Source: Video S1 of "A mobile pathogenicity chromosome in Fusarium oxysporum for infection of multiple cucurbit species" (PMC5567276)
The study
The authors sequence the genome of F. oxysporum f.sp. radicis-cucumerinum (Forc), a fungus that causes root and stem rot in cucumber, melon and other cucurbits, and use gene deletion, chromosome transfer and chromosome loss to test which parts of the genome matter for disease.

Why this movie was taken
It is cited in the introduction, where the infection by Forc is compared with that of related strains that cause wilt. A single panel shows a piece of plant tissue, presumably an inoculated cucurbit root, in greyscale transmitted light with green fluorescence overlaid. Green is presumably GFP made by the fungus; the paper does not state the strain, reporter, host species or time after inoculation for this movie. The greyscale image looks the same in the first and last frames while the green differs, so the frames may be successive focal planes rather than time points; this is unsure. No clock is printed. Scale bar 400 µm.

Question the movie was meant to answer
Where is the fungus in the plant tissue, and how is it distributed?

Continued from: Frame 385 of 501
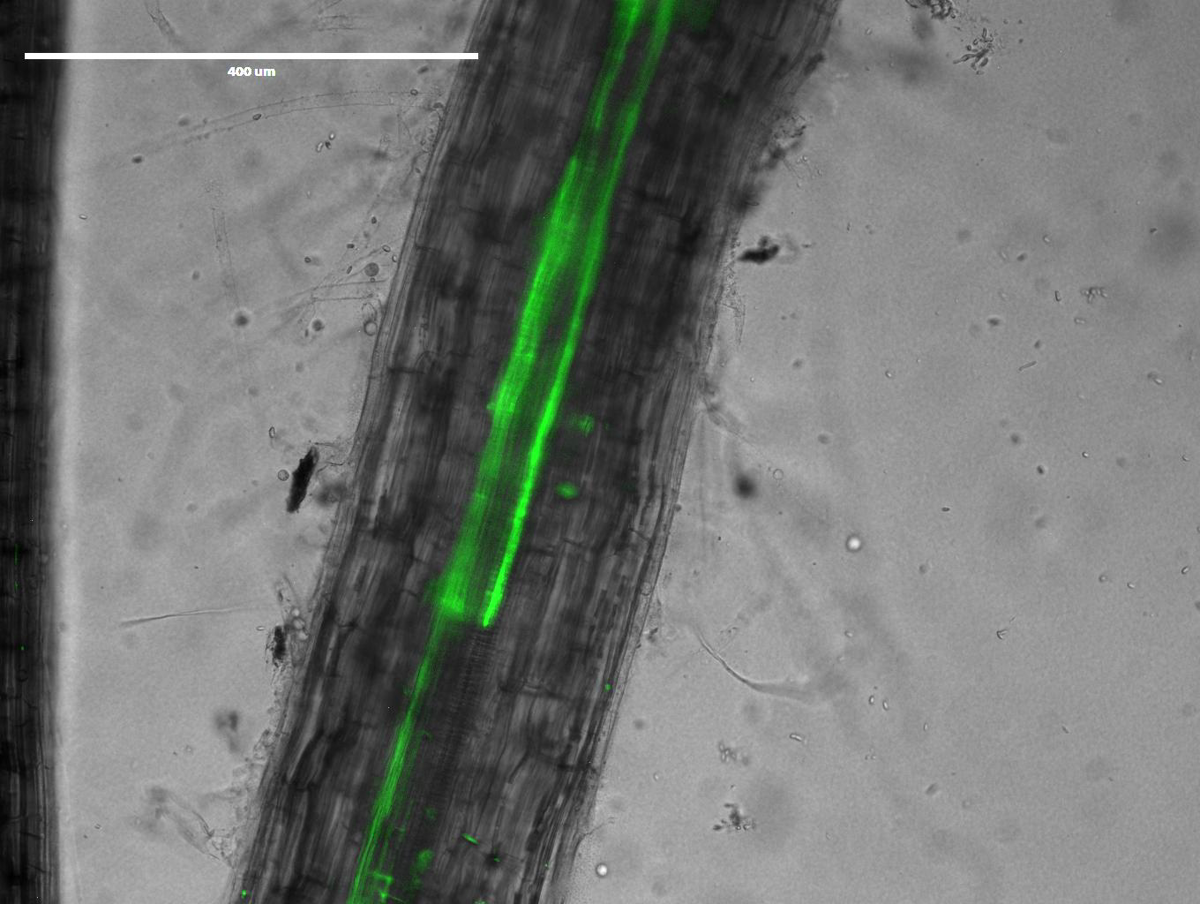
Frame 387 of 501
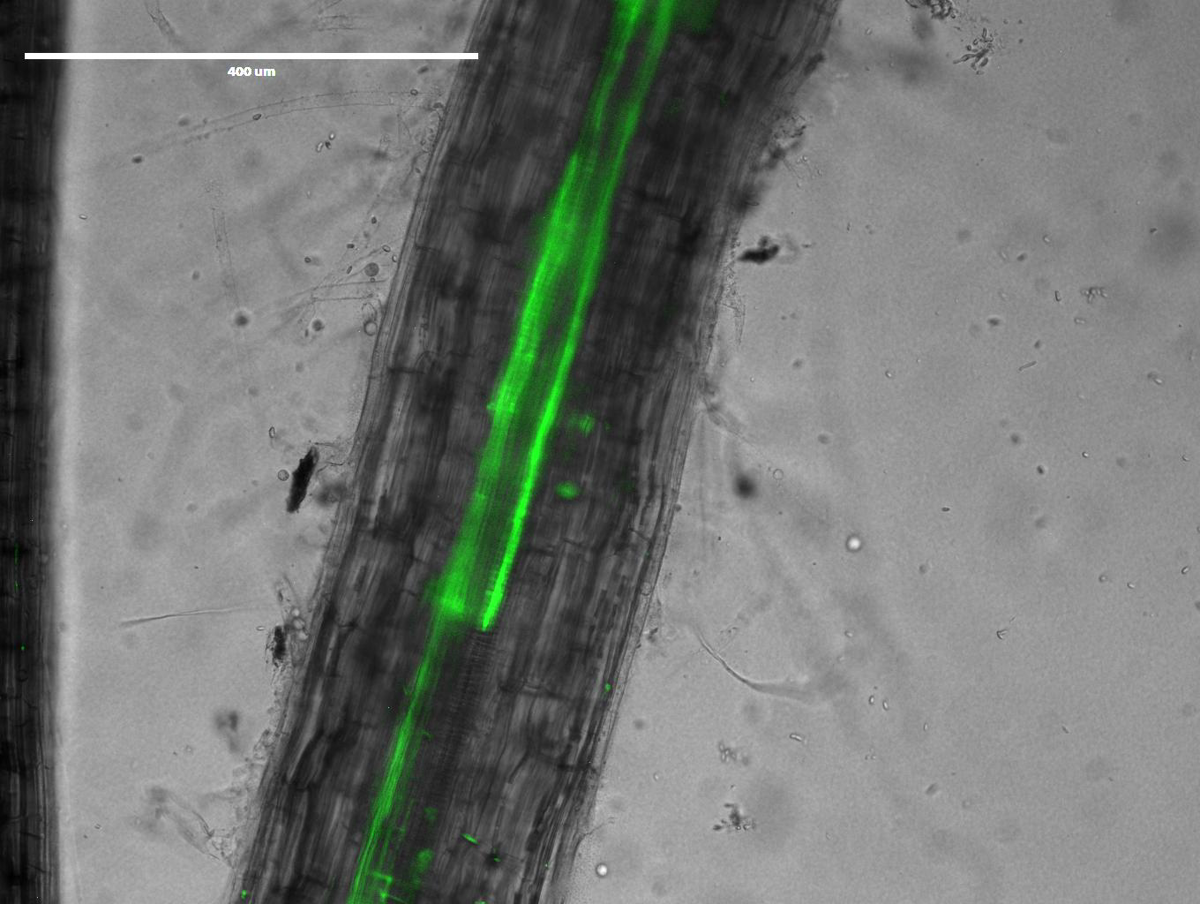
The fungus keeps the same distribution, and the brightness that fell at frame 385 partly returns. Weak patches in the cortex and diffuse signal around the stele become slightly more visible again by the last frame, while the oval swelling and its fainter neighbour stay in place. Hyphae would not be expected to lose and regain cytoplasm together this quickly, so the dimming most likely came from how the signal was recorded rather than from fungal death or withdrawal.

The front of the xylem column lies only about 3 µm farther along the cross-banded file, too little to judge alone but in line with its earlier growth. That its position hardly responds to dimming and recovery supports a real fungal end. The abrupt step in the neighbouring strand also stays put, and the stele still holds most of the fungus.

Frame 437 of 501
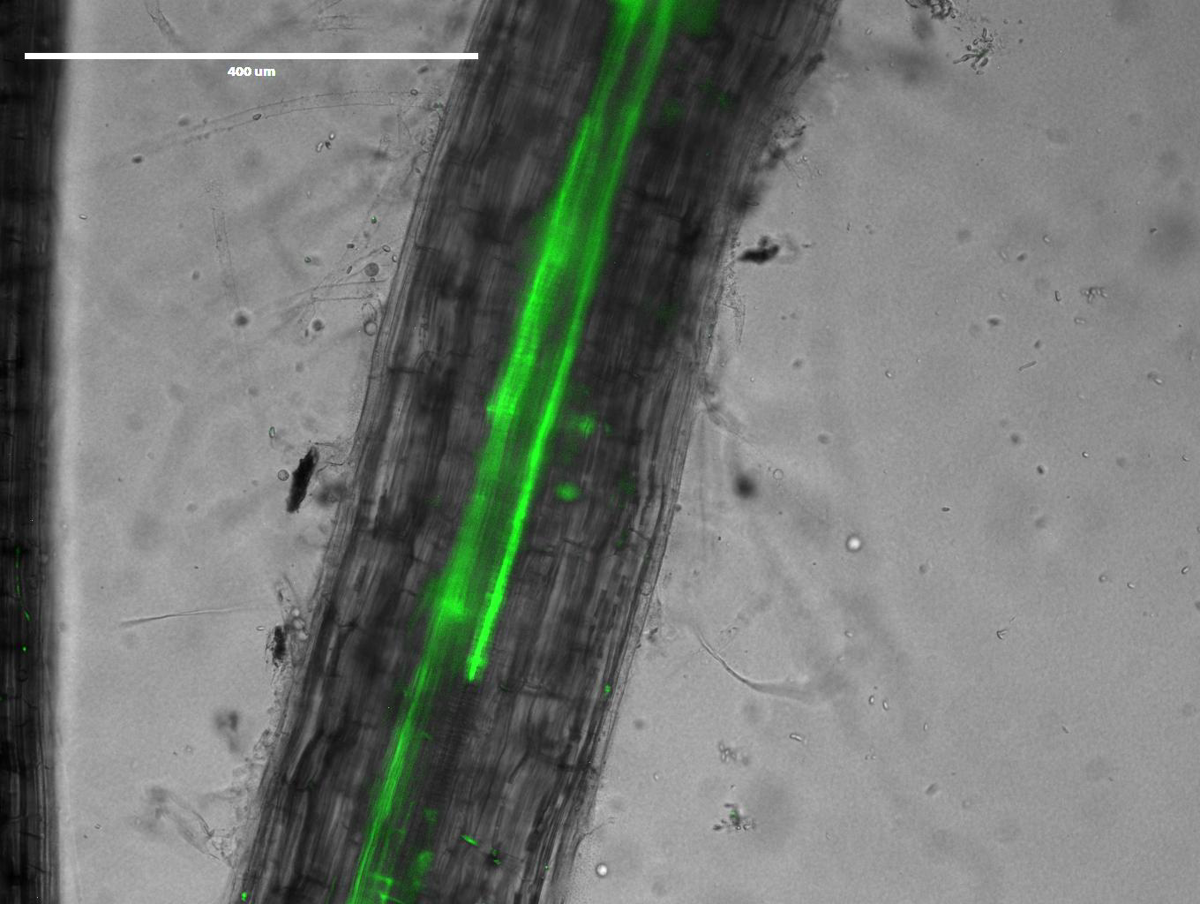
The fungus extends about 45–50 µm farther along the same vessel file, at a nearly even pace just under 1 µm per frame. Its front now covers much of the cross-banded wall that lay ahead of it, so the path still follows one probable xylem vessel, and no end wall visibly delays it. By the end, the front narrows to a short point beyond a slightly swollen region, possibly a leading hypha ahead of others packed behind.

On the opposite flank of the stele, the other front lengthens by roughly 30–35 µm toward the other end of the root. This continues the growth in both directions along the vessels, with the two fronts still moving at similar speeds.

The abrupt step in the neighbouring strand and the oval cortical swelling stay put. Faint signal reappears in the cortex and the separate tissue piece, but also on material outside the root, so it is weak evidence for new fungus.

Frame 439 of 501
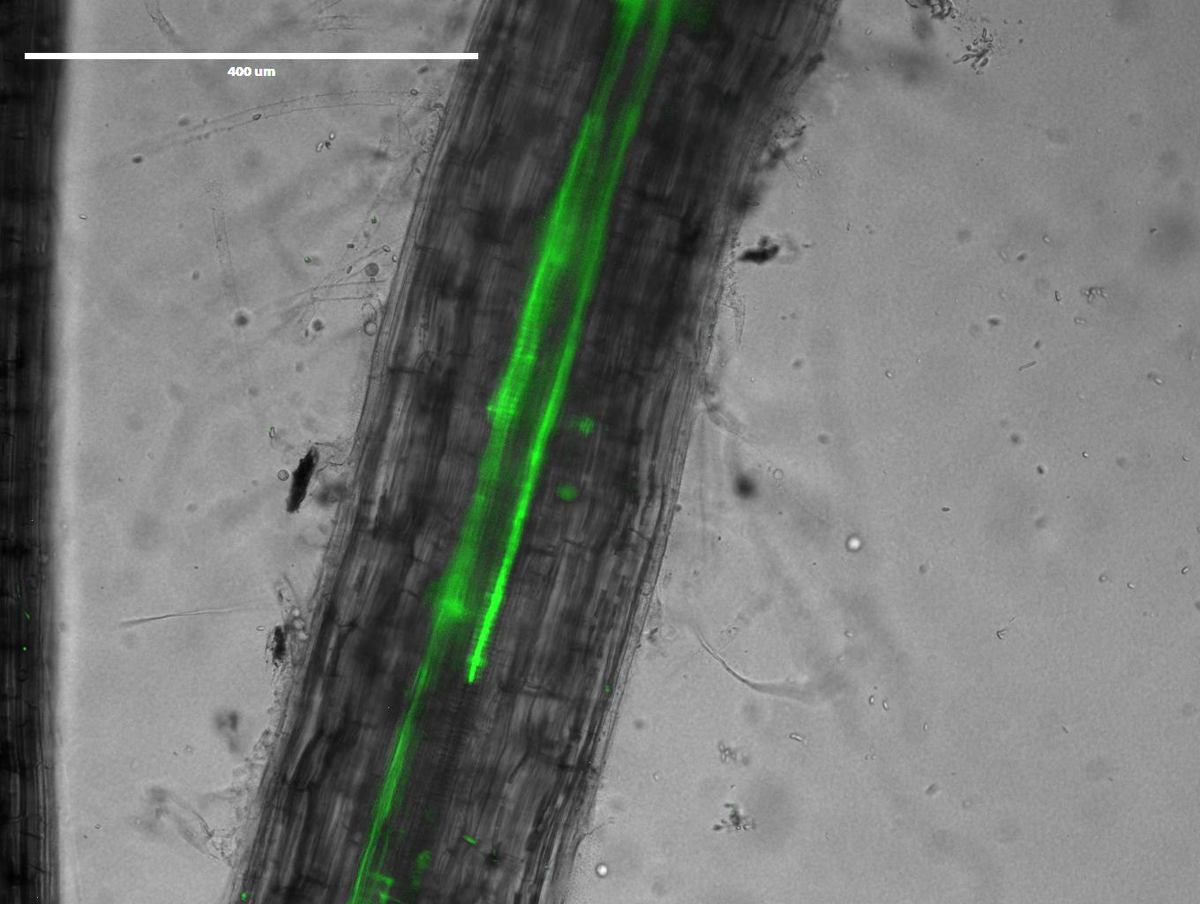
The fungus probably did not change here; the recorded signal drops in the last frame, as at frame 385. The oval cortical swelling and its neighbour dim in place, and the faint cortical patches, the threads in the separate tissue piece and the weak signal on material outside the root nearly vanish together. Hyphae in separate tissues would not be expected to lose cytoplasm at the same moment, and loss of signal outside the root confirms that the faintest patches are poor evidence for fungus.

The xylem column's front stays within about 2–3 µm of its place, and its short point beyond the swollen region persists. With less glare, the column looks slimmer and its serrated margins clearer, so part of the width I attributed to packed hyphae was probably glare. The serrations still fit fungus pressed against banded vessel walls.

The brightest signal still follows several stele files, including threads farther down with crosswise links, while cortical fungus remains sparse at this depth.

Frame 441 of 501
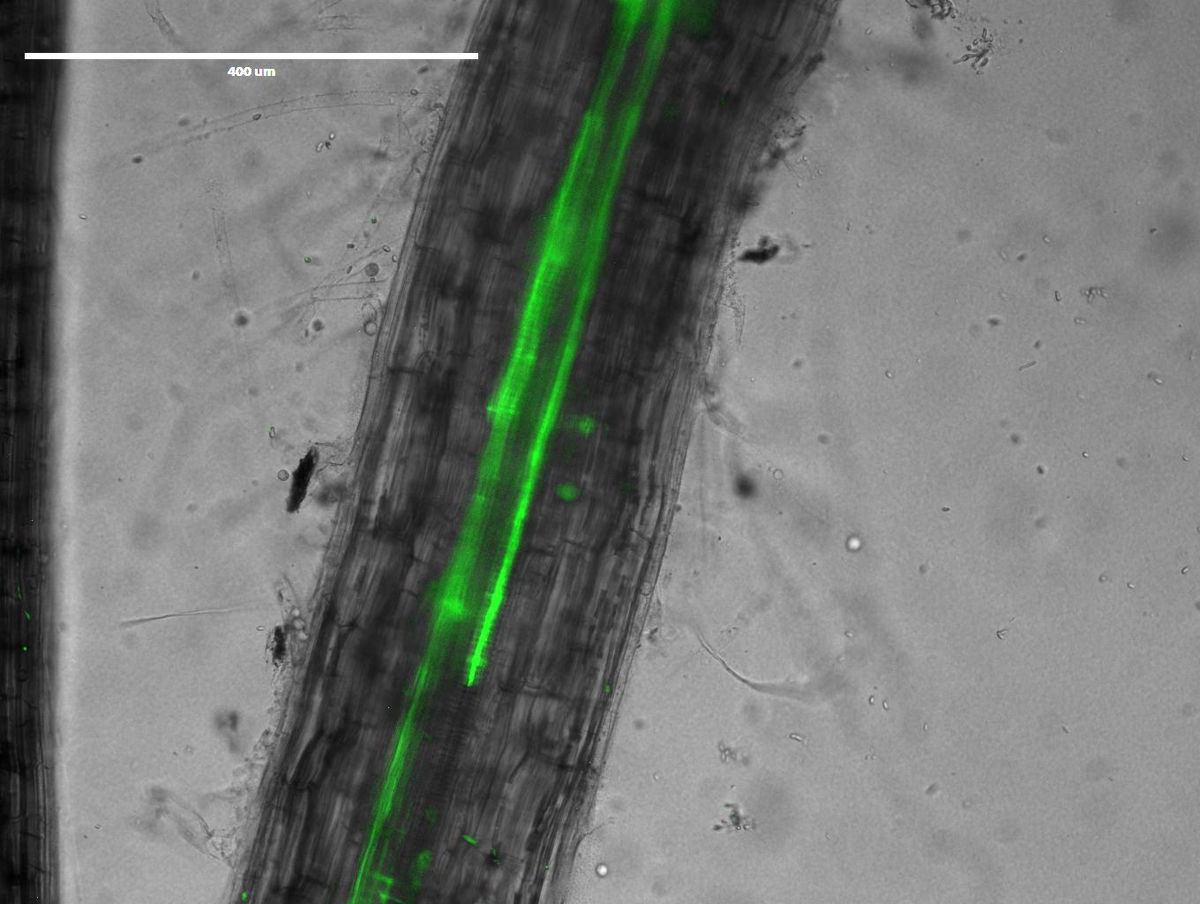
The fungus keeps the same distribution, and part of the signal lost at frame 439 returns. Faint patches in the cortex and weak spots in the separate tissue piece become slightly more visible together, which repeats the dimming and recovery at frames 385–387 and again points to how the signal was recorded, not to hyphae losing and regaining cytoplasm.

Between the stele and the speckled cortical spot beside it, a faint patch becomes a little clearer. It may be part of a hypha linking the vascular fungus to the cortex, lying mostly out of focus, but it is too weak to show a continuous connection.

The front of the xylem column lies only about 3–4 µm farther along its vessel file, a short step that matches its earlier growth. The oval swelling and the abrupt step in the neighbouring strand stay put, so the stele still holds most of the visible fungus.

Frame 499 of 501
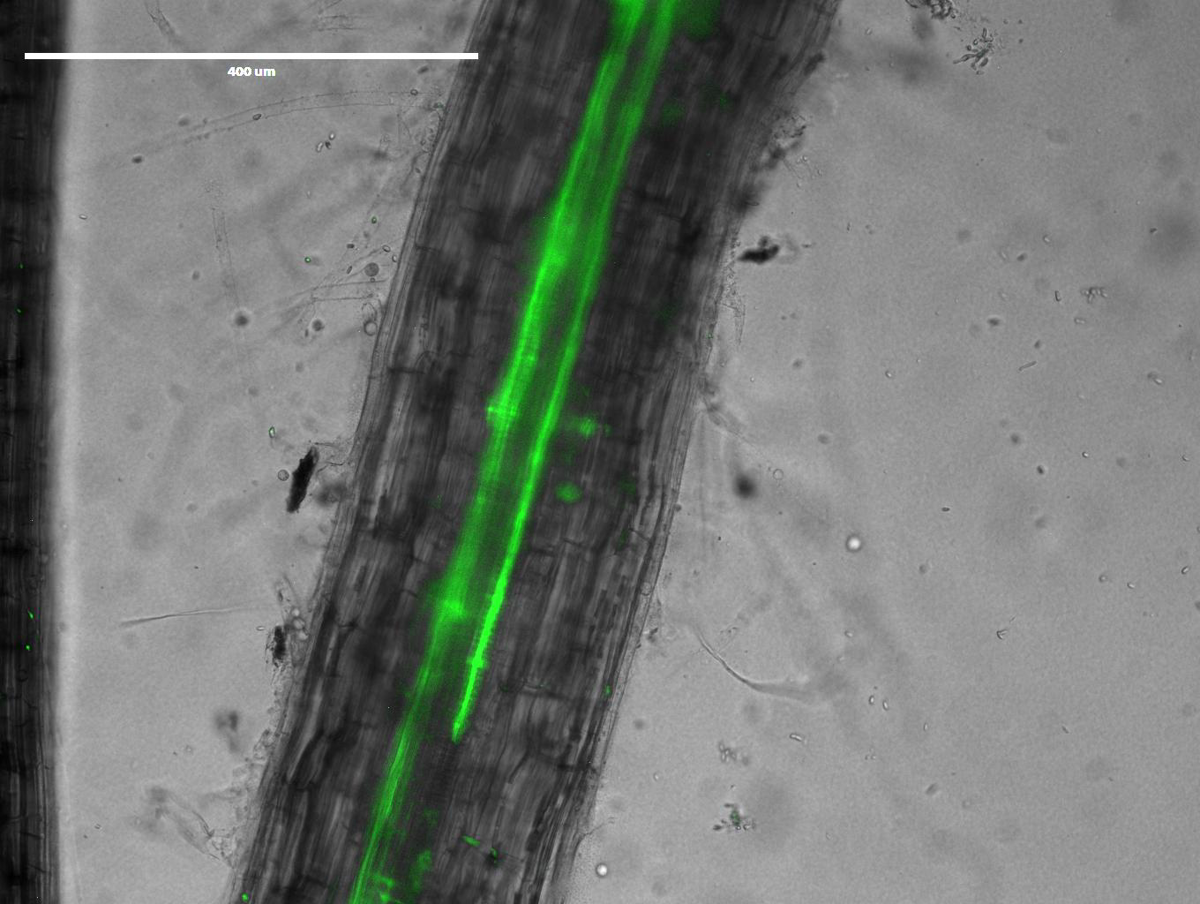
The fungus grows about 50 µm farther along the same probable xylem vessel, at a steady pace of roughly 0.9 µm per frame. The swollen spot near the earlier front stays fixed while a slimmer thread continues past it to a slightly hooked end. It therefore marks a local feature, perhaps a side branch or a vessel joint, rather than a mass of hyphae moving behind a leader. Along the new stretch, faint evenly spaced bands flank the bright core, so the thread probably runs in the lumen with the vessel's wall thickenings lit beside it.

On the opposite flank of the stele, the other front advances some 55 µm toward the other root end. The colony is thus still extending both ways along the xylem.

The older part of the column, back toward the speckled cortical spot, dims slightly. A slow drift in depth, bleaching or cytoplasm moving forward could each cause that, and the movie cannot separate them. Faint cortical patches return, but so does signal outside the root. The stele holds long, continuous fungal strands in several files, with sparse fungus in the cortex.

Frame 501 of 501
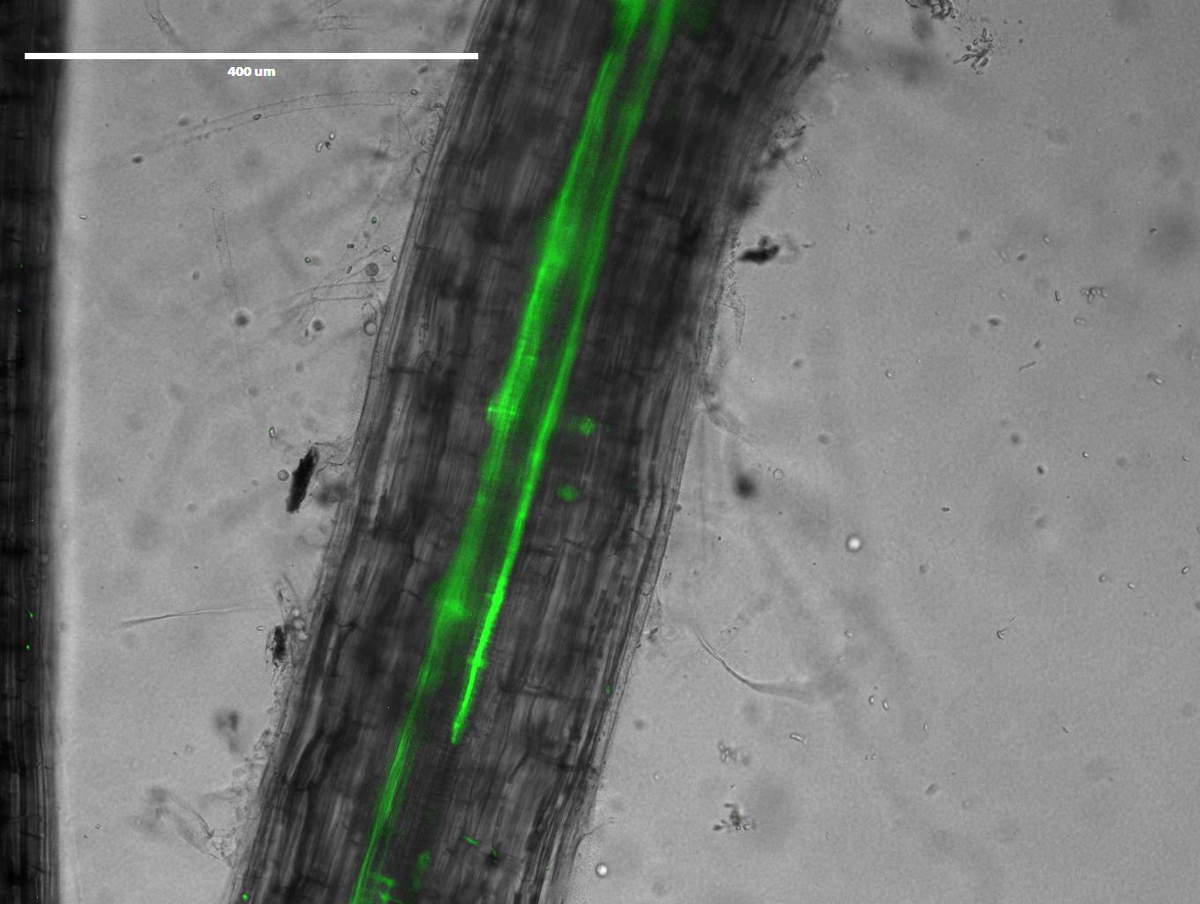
The fungus probably did not change here; recorded signal drops in the last frame, as at frames 385 and 439. The two cortical bodies beside the stele keep their positions while dimming and losing their faint halos, and the weak outer cortical patches almost vanish. Glow between the stele strands falls too, so some of it was glare or out-of-focus fungus rather than hyphae filling that space.

Such drops remove glare and sharpen edges, so part of the change at frame 295 was also lost signal, alongside the real step in depth.

The column's tip lies only about 2 µm farther along the same probable vessel, in line with its growth so far, and the front on the opposite flank holds its place.

The secure finding is that presumed GFP-expressing fungus forms long strands in several stele files, probably xylem, and extends along them in both directions, with sparse cortical fungus that is easily undercounted. Such vascular colonisation resembles that of wilt-causing relatives, and both Forc and the wilt pathogen of melon are known to colonise root xylem of cucurbits [PMC7749751]. This movie alone cannot identify the strain or show how it harms the plant.

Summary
The tissue appears to be a cucurbit root, with a cortex surrounding a water-conducting stele. At frame 1 a presumed GFP-expressing fungus already occupied it: long parallel strands followed the stele, while scattered, crooked hyphae lay in the cortex. From frame 1 to 501, the end of one strand advanced about 570 µm along a single file, probably a xylem vessel. It sped up from about 0.6 µm per frame at the start to about 1.5 around frames 183–267, slowed to about 0.9 by the end, and entered a cross-banded stretch of probable vessel wall. A second strand farther down the stele lengthened the same way, while on the opposite flank a front visible from about frame 100 moved some 300 µm toward the other root end. Growth explains this best. At the refocusing steps (frames 294 and 352), a slanting hypha in a separate tissue piece shifted by 30–55 µm, but the fronts kept to their own paths; cortical hyphae changed mainly at these steps. Recorded signal dropped and recovered several times without fungal change. No clock is printed, so no rate per hour can be given. Cortical breakdown could not be judged, because the greyscale is one reused image.

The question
The fungus lies mainly in the stele, as long strands in several files, with sparse hyphae in the cortex, and during the movie it extends along the stele in both directions. The movie answers the question well for the stele and partly for the cortex. Frame 1 shows both compartments best; frames 183 and 347 show the continuous strand and further stele threads; frames 387 and 501 show strands on both flanks. The cross-banding ahead of the strand at frame 387, matching the bands beside it afterwards, supports a xylem location, but vessel lumens are not resolved in cross-section. Cortical fungus varies with depth and recorded signal, so it is probably undercounted. Wall autofluorescence may add to the steady glow. Both Forc and the melon wilt pathogen colonise xylem of cucurbit roots [PMC7749751], so this pattern does not identify the strain. Entry route and which root end faces the shoot remain unknown.

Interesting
1. The fungal strand is a bright core flanked by regular bands (frames 347, 387 and 501). Hyphae may press between ring or spiral wall thickenings, or the bands may be wall lit by the fungus. Confidence: high for the banding, low for the cause. Test: confocal cross-sections with lignin stain and uninoculated roots.

2. Fungal fronts advance both ways along the xylem (frames 183 to 501). Growth in both directions means that sap flow alone does not carry the colony. Confidence: high for the opposed movement, moderate for hyphal tips as its cause. Test: timed z-stacks with root tip and shoot marked and a membrane dye to show single tips.

3. Thin oblique or crosswise threads meet the stele strands (frame 183), yet the strand passes them without turning. They may be hyphae crossing between vessels, spreading the colony sideways. Confidence: low, since no pit is resolved. Test: three-dimensional confocal imaging or electron microscopy.

